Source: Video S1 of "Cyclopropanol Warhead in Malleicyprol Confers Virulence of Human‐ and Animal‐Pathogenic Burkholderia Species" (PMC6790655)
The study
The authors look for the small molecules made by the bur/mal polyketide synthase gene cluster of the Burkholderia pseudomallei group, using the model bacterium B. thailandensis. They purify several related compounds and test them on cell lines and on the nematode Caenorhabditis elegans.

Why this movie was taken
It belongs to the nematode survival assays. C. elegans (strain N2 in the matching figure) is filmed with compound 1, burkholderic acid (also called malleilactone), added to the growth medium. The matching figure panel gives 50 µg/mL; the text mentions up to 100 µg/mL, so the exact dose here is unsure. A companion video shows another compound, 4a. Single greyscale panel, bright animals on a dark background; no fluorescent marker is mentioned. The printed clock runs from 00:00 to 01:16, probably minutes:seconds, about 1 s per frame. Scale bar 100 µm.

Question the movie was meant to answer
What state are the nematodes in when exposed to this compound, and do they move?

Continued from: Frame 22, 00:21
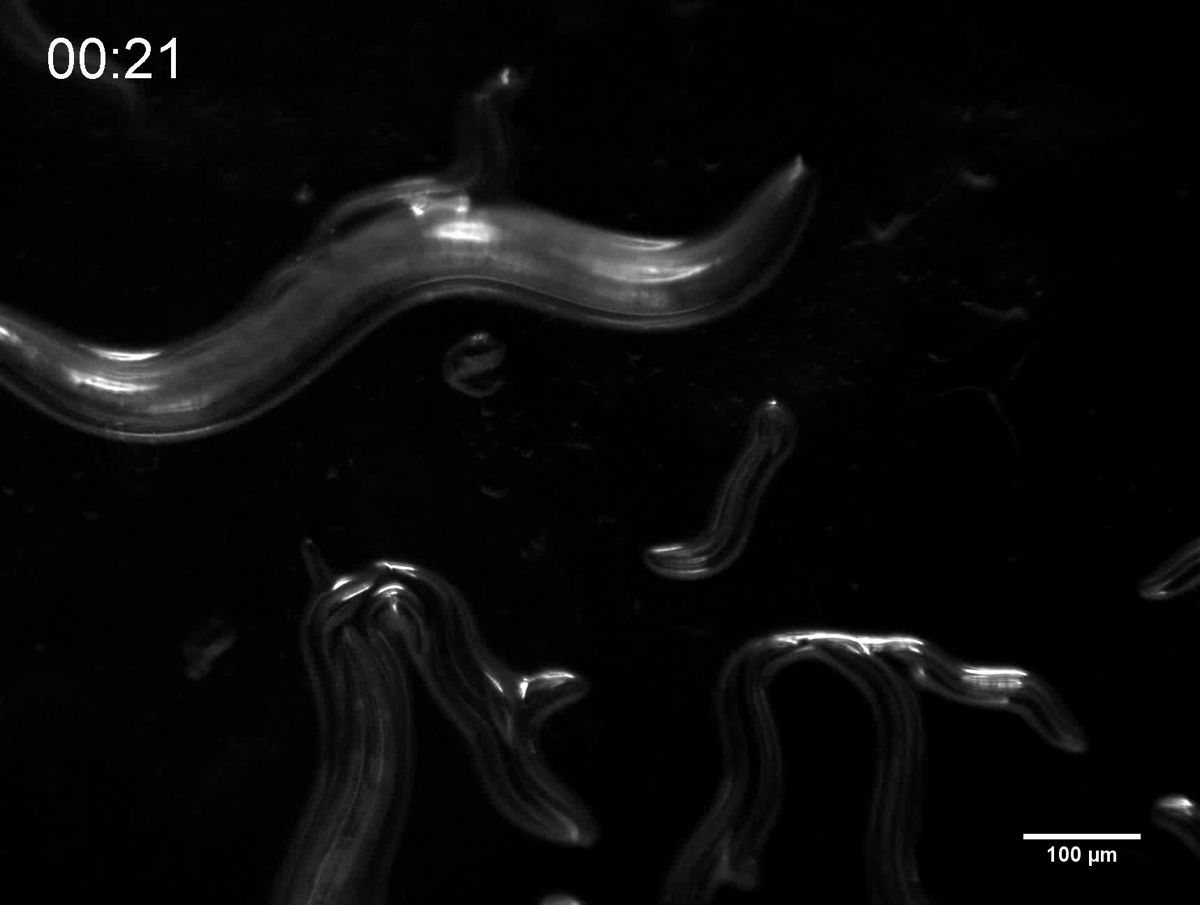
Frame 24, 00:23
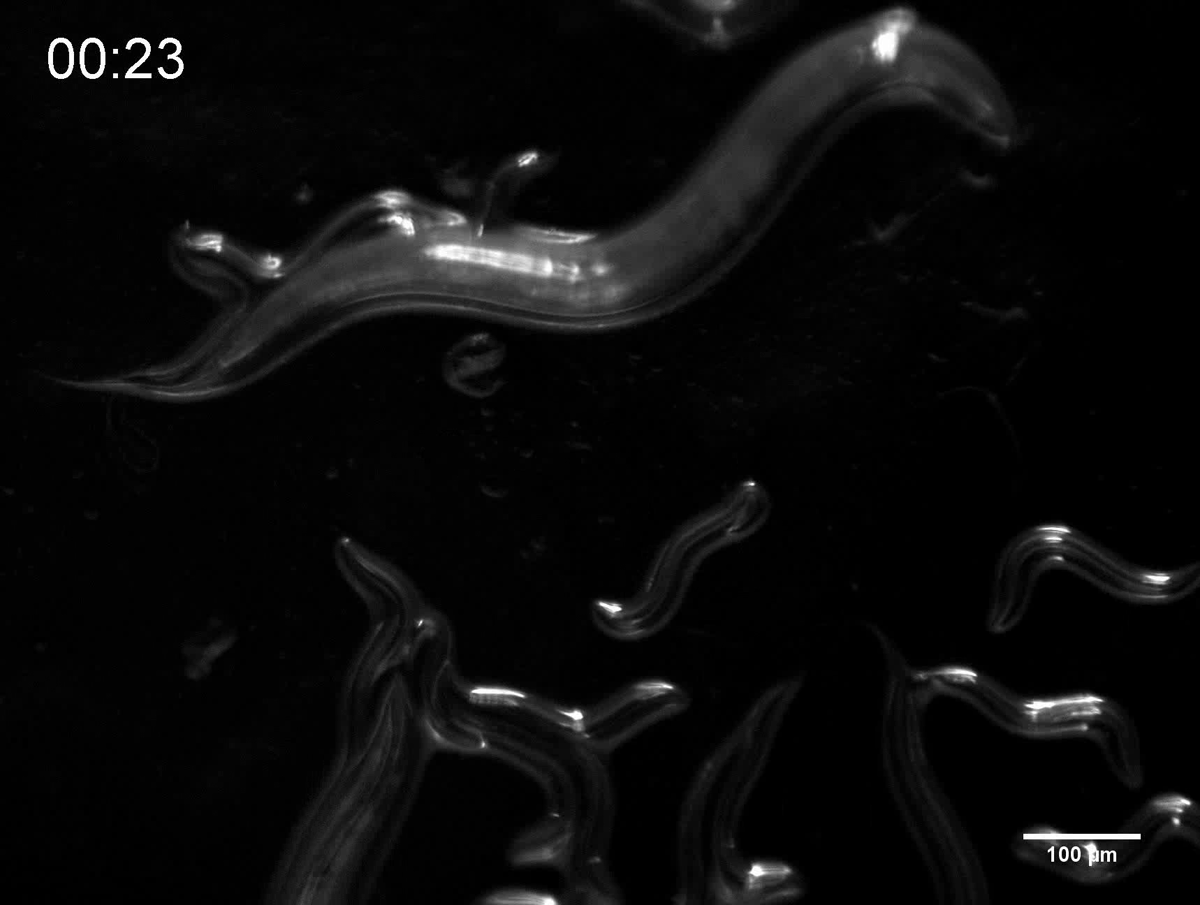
The thick nematode is now visible along its whole length, and its long whip-like tail trails behind. This confirms that the swinging end is the head and that the crawl is forward. At about 0.95 mm long it is probably an adult hermaphrodite, since males have a blunt fan-shaped tail. The head swings out by about 125 µm and then back by 160 µm, while the body follows with several opposed bends at once. The bending wave therefore still spans the full animal.

A slender worm appears to slide along the adult's back toward its tail, where a loop peels free, so the shared film does not immobilise it.

In the right-hand cluster the two limbs that had formed one broad arch part into two tapered tips, so they belong to separate animals that had been held end to end. A new worm enters with its tip moving about 90 µm/s. The lone worm crawls on with its blunt end leading and its rear still doubled into a tight fold. Burkholderic acid still causes no visible paralysis.

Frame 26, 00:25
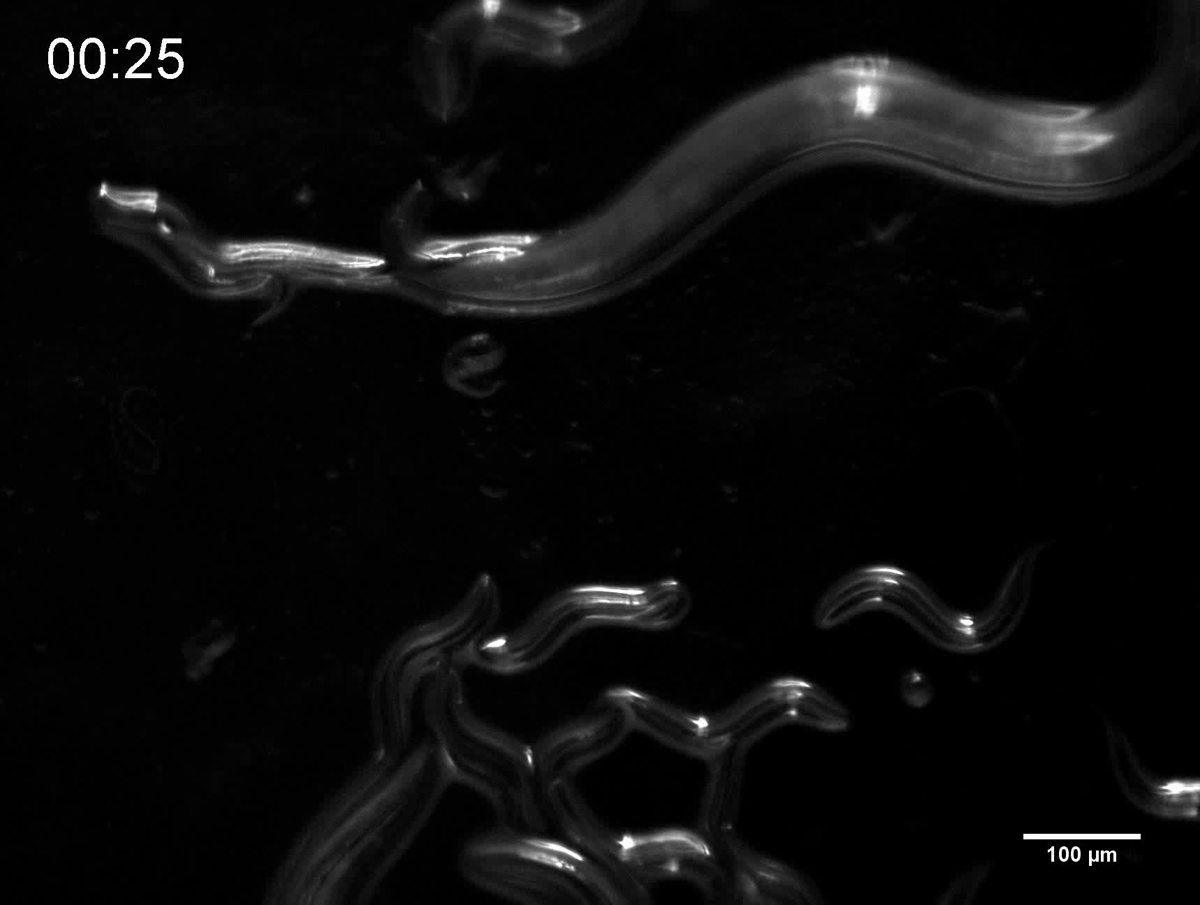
The smallest stage tested so far is crawling efficiently. The worm that entered at the right is now wholly visible and about 250–280 µm long, so it is probably a young, L1-sized larva. Its blunt end leads at roughly 70–85 µm/s with the thin tail trailing, and its crests stay almost fixed while the tail slides through them. The bending wave is therefore passing backward with very little slip.

The adult's head advances about 125 µm in the first second, then leaves the view with its front bent the other way. Its bends drift slightly backward, probably some slip, perhaps with added drag from the worms on its rear. One of these extends its free end away from the tail as the adult pulls ahead.

The lone worm travels about 50 µm/s and reaches the lower cluster with its rear still folded into a rounded hairpin. Its head has thus resumed forward crawling before the tail has come out of the probable omega turn. There, another worm pushes past a neighbour at about 65–70 µm/s, while two formerly touching animals separate. Larvae and adult still show no visible paralysis.

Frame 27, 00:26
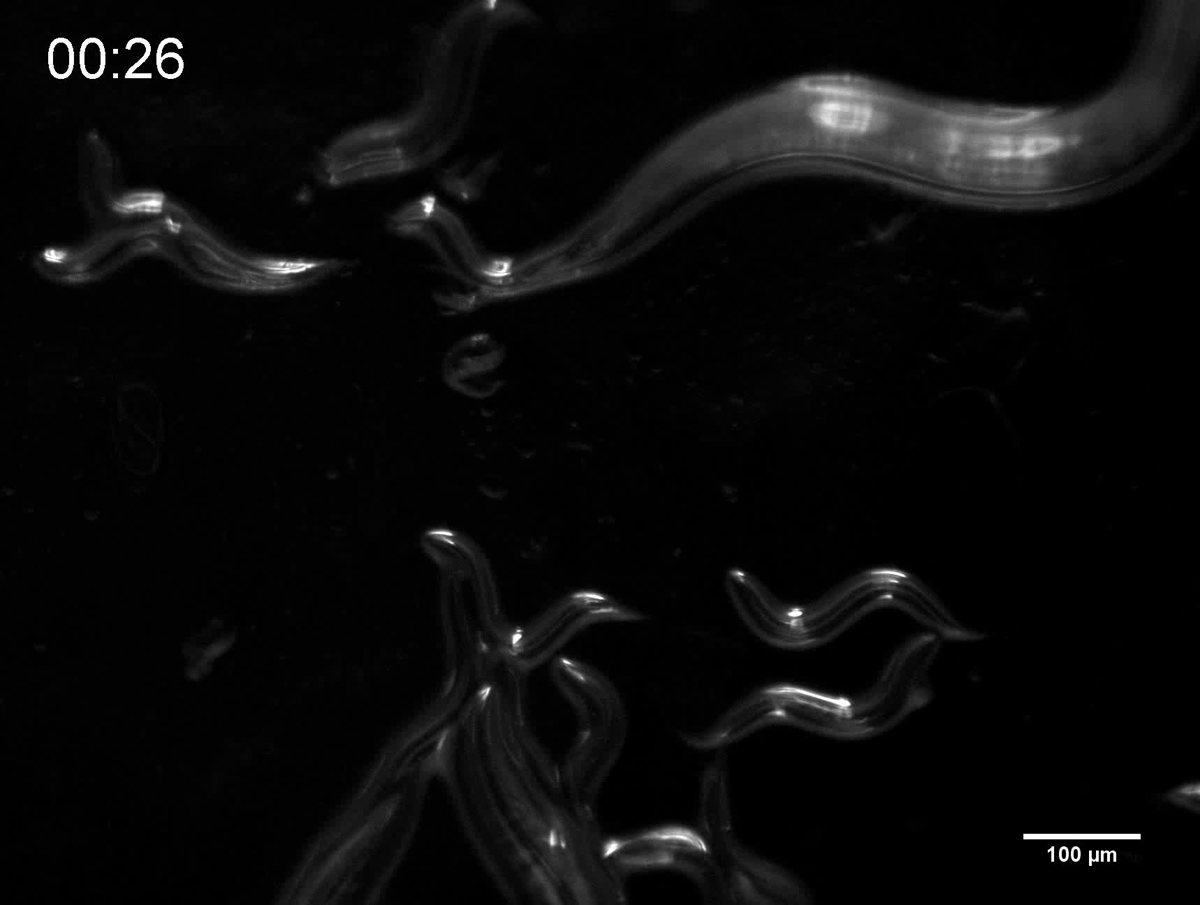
The adult's drive now breaks part of the group apart. As it crawls forward, its thinner rear replaces its thick trunk beside the larvae, and a gap opens between it and the pair behind. One larva still touches its tail, but that animal's free end moves only about 30 µm, so the adult seems to slide past it rather than tow it. The shared film therefore probably resists separation more than sliding. The adult's main crest shifts about 30 µm rearward, so some slip persists. Where its trunk had lain, an oval body about 43 by 20 µm is now exposed; only a smaller speck was nearby before, so it may be a freshly laid egg or debris moved by the adult.

At the cluster, the lone worm's pointed tail springs out of its fold, which completes the probable omega turn about 10 s after it began. A slender larva nearby frees its tail as its head travels about 95 µm in the second. Its central crest stays almost fixed, as does that of the L1-sized larva, which keeps crawling at about 80 µm/s. The head of another worm advances roughly 110 µm at the upper edge. Coordinated waves thus persist across sizes, with no paralysis visible under burkholderic acid.

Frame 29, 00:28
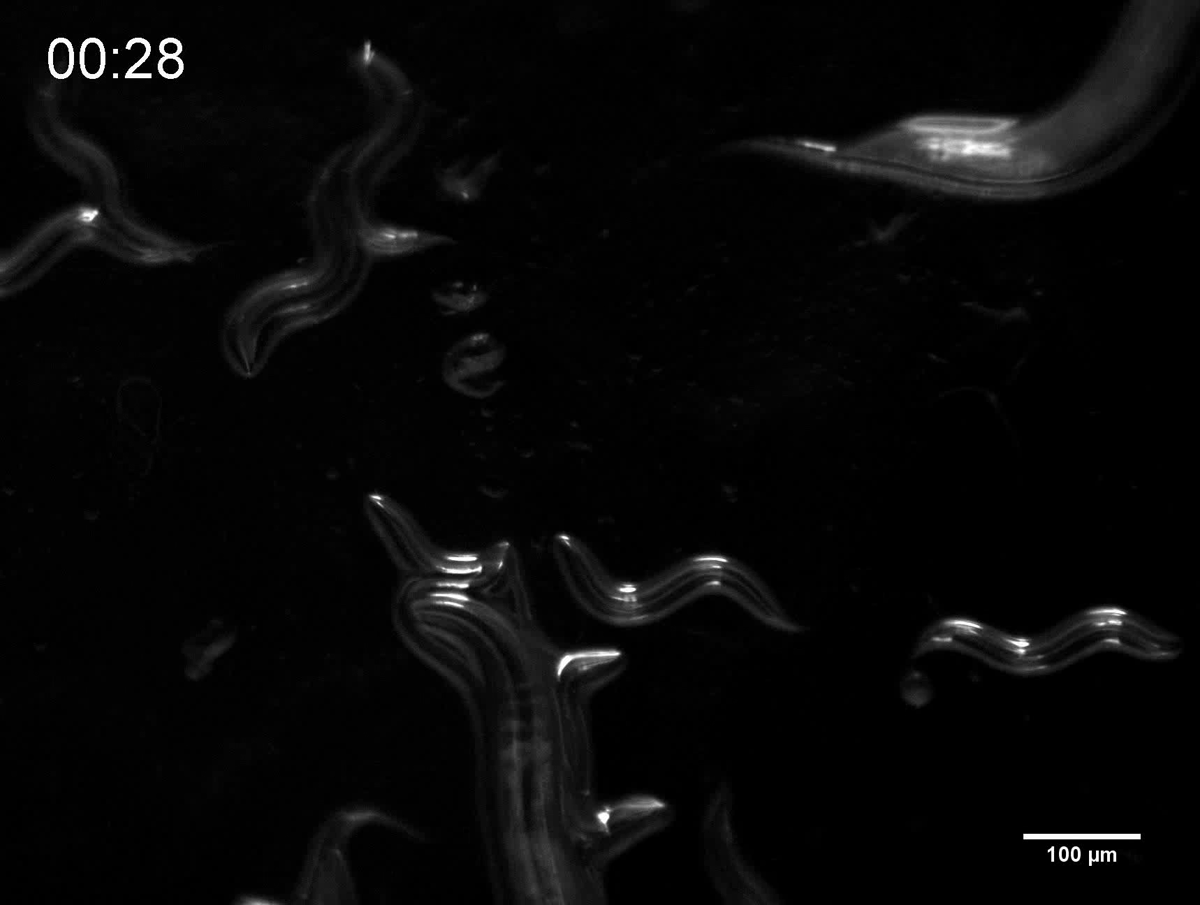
The adult's propulsion finally wins over the film holding it to the larva. At 00:27 its tapered tail is drawn into a nearly straight line to the larva's pointed end. By 00:28 the two are apart, and the adult's tail lies well ahead, swung into line with its body. Contact thus slid down to the tail tip before breaking, which fits a film that resists separation more than sliding. The freed larva then lies along the one from the upper edge, whose leading end advances about 115 µm, then 75 µm.

The L1-sized larva nearly repeats its posture after 2 s, with the opposite bend in between, and travels about 150 µm, close to one body wavelength. This implies roughly 0.5 undulations per second with little slip, comparable to healthy crawling in other work. Its neighbour slides past at about 100–110 µm/s.

Below, one animal separates from the bundle while others bend sharply. Burkholderic acid has still caused no visible paralysis.

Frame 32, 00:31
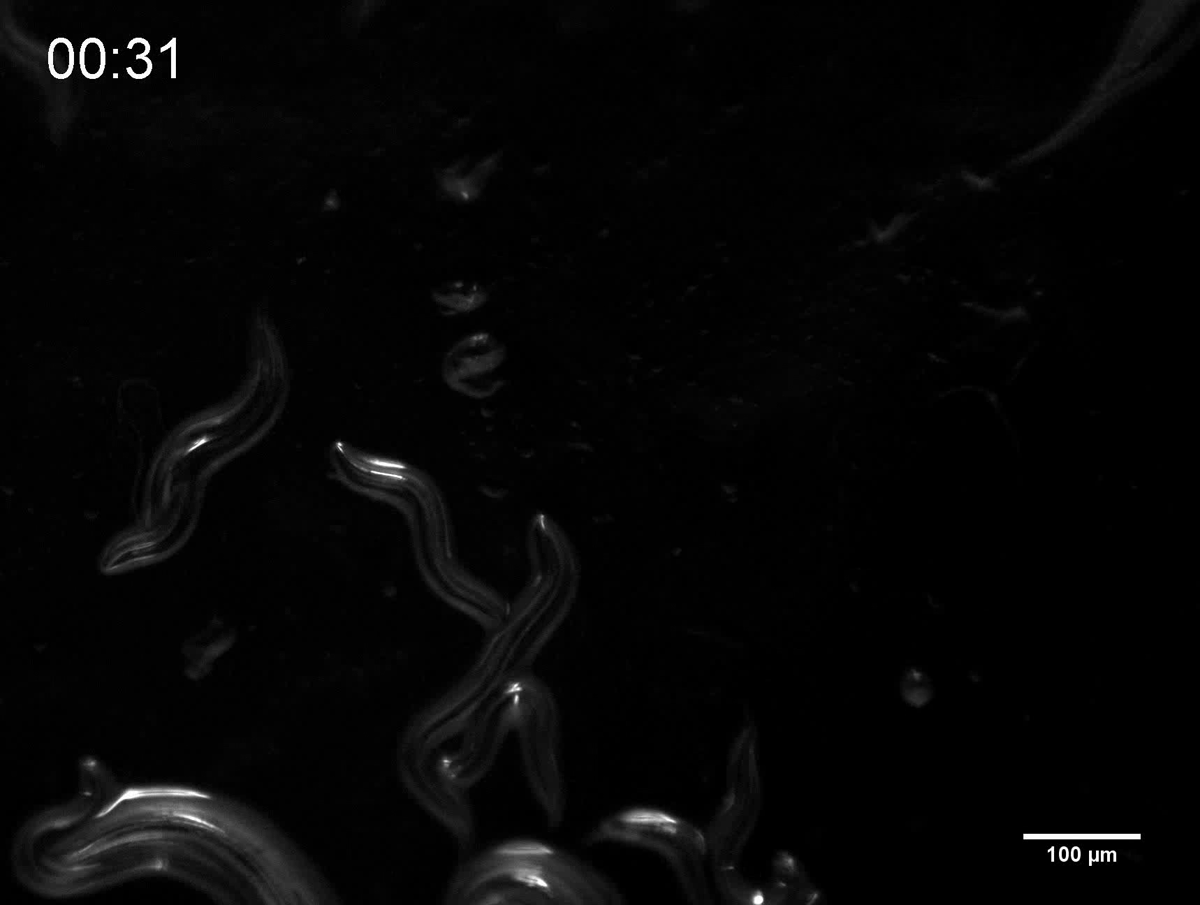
The exposed nematodes break up their main cluster under their own power. The thick animal at its core pulls out of the bundle: its end retreats roughly 160 µm between 00:29 and 00:30, and by 00:31 only a strong arch of a thick body remains at the lower edge. A clear front of about 150 µm gives way to cross-banded, granular tissue in that animal, probably the junction of pharynx and intestine, so the withdrawing end is probably the head and this is a second reversal. The slender worms it had lain among stay behind, crossed and sharply bent, and one extends away until only its rear touches them. Losing the thick body probably removes much of the shared film's contact area.

At upper left, two larvae slide apart in opposite directions, the lower one's leading end advancing 60–90 µm/s. The L1-sized larva crawls out at 85–95 µm/s, no slower than before. Another thick animal sweeps in at the lower left by 00:30, then hardly moves for a second. Given the earlier recoveries, that is too brief to call paralysis.

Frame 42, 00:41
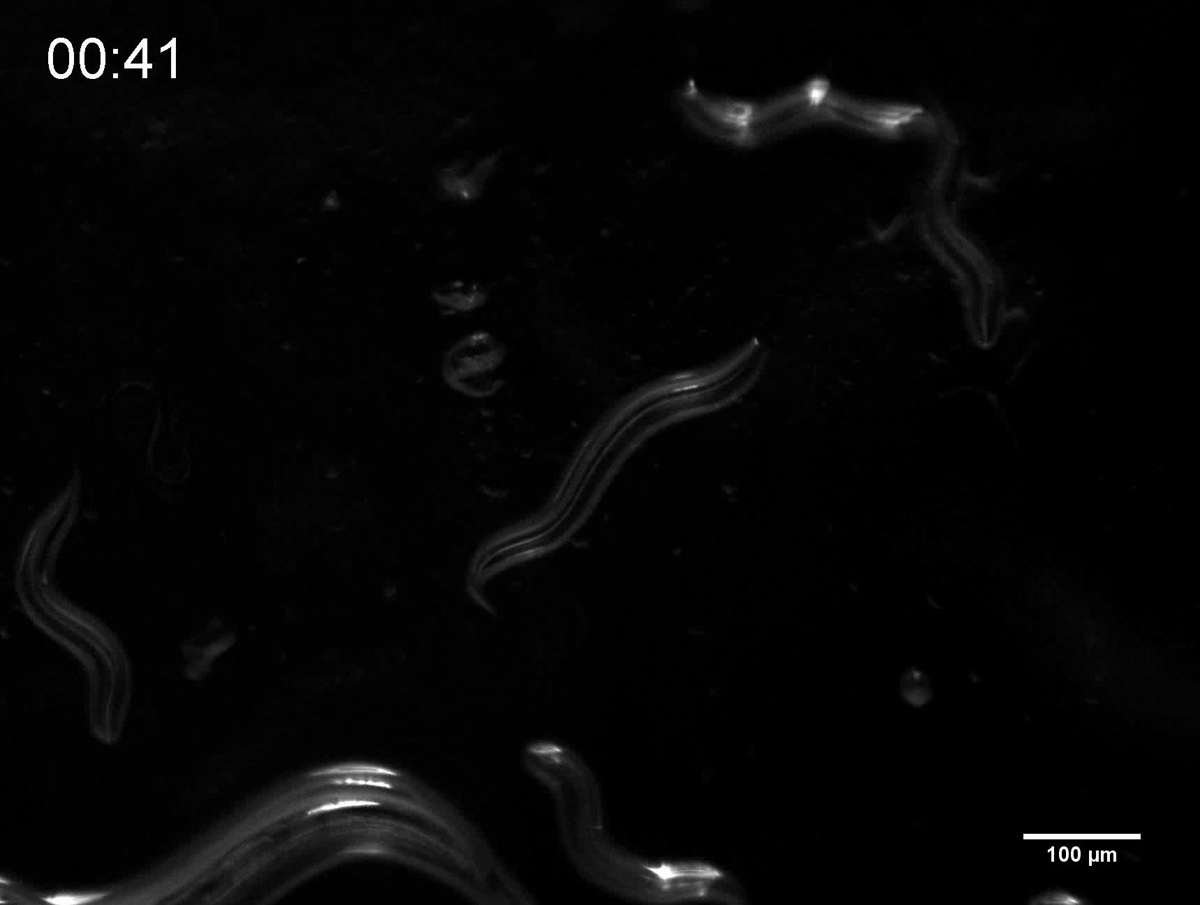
The last of the central cluster disperses, so these nematodes can still free themselves by crawling. One slender worm slides off its neighbour by 00:33, pointed tail trailing. The remaining knot first tightens into a small loop, then opens by 00:36. Another worm pulls away, and at 00:38 a thin strand still links its tail to the thick animal's back, but it is free by 00:39. This again fits a liquid bridge thinning until it breaks. A companion probably stays along that animal's back.

The thick animal that had briefly stalled rebends into an arch by 00:34. The arch then drifts only about 75 µm in 7 s while its flanks open out; this could be a pause or a body threading through a fixed bend.

At left, a worm emerges from an encounter and crawls at 90–100 µm/s, blunt head leading. Two newcomers at the upper right diverge at about 65 µm/s each. Ten seconds on, speeds have not declined, and no paralysis is visible under burkholderic acid.

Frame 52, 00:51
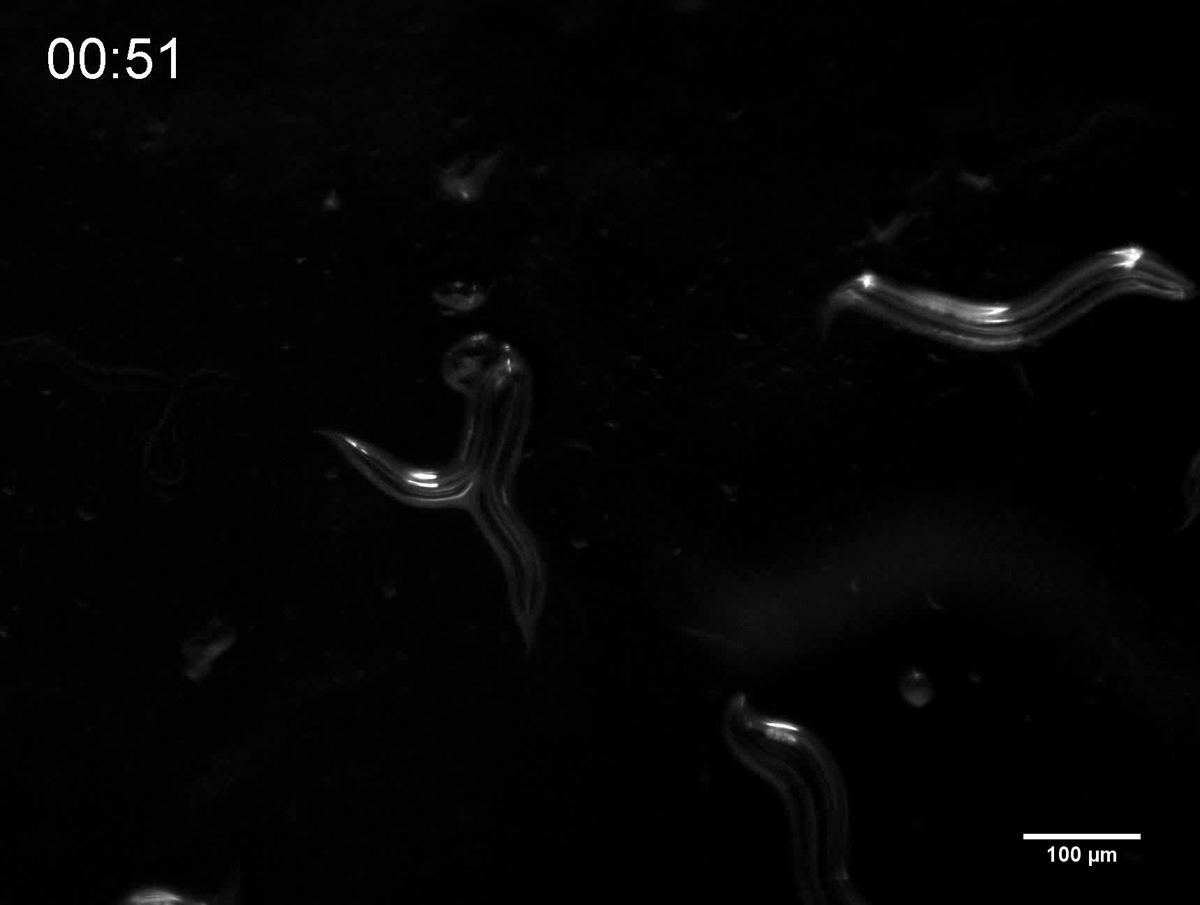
These nematodes keep crawling, and the thick animal's standing arch now looks more like a track than a stall. The arch holds its place until 00:46, then its right limb withdraws through it and the animal slides out toward the lower left, almost gone by 00:51. A body threading through a fixed bend therefore fits better than a pause. A small companion clings to the departing end. A blurred thick body, probably an adult at another depth, advances from the right at about 20 µm/s.

The central worm travels about 370 µm in 10 s, and from 00:44 its head bends to opposite sides in successive seconds. That is roughly 0.5 undulations per second, matching the L1-sized larva, although images 1 s apart cannot exclude a faster rhythm. Its crests shift backward between repeats, so it slips more than that larva.

At right, a worm crawling at 60–75 µm/s meets another and is nearly clear again within a second or so. Another enters from the left, pulls its pointed tail along at about 85 µm/s, and bends against a neighbour beside an egg-sized body, probably joined by the shared film. No paralysis is visible under burkholderic acid.

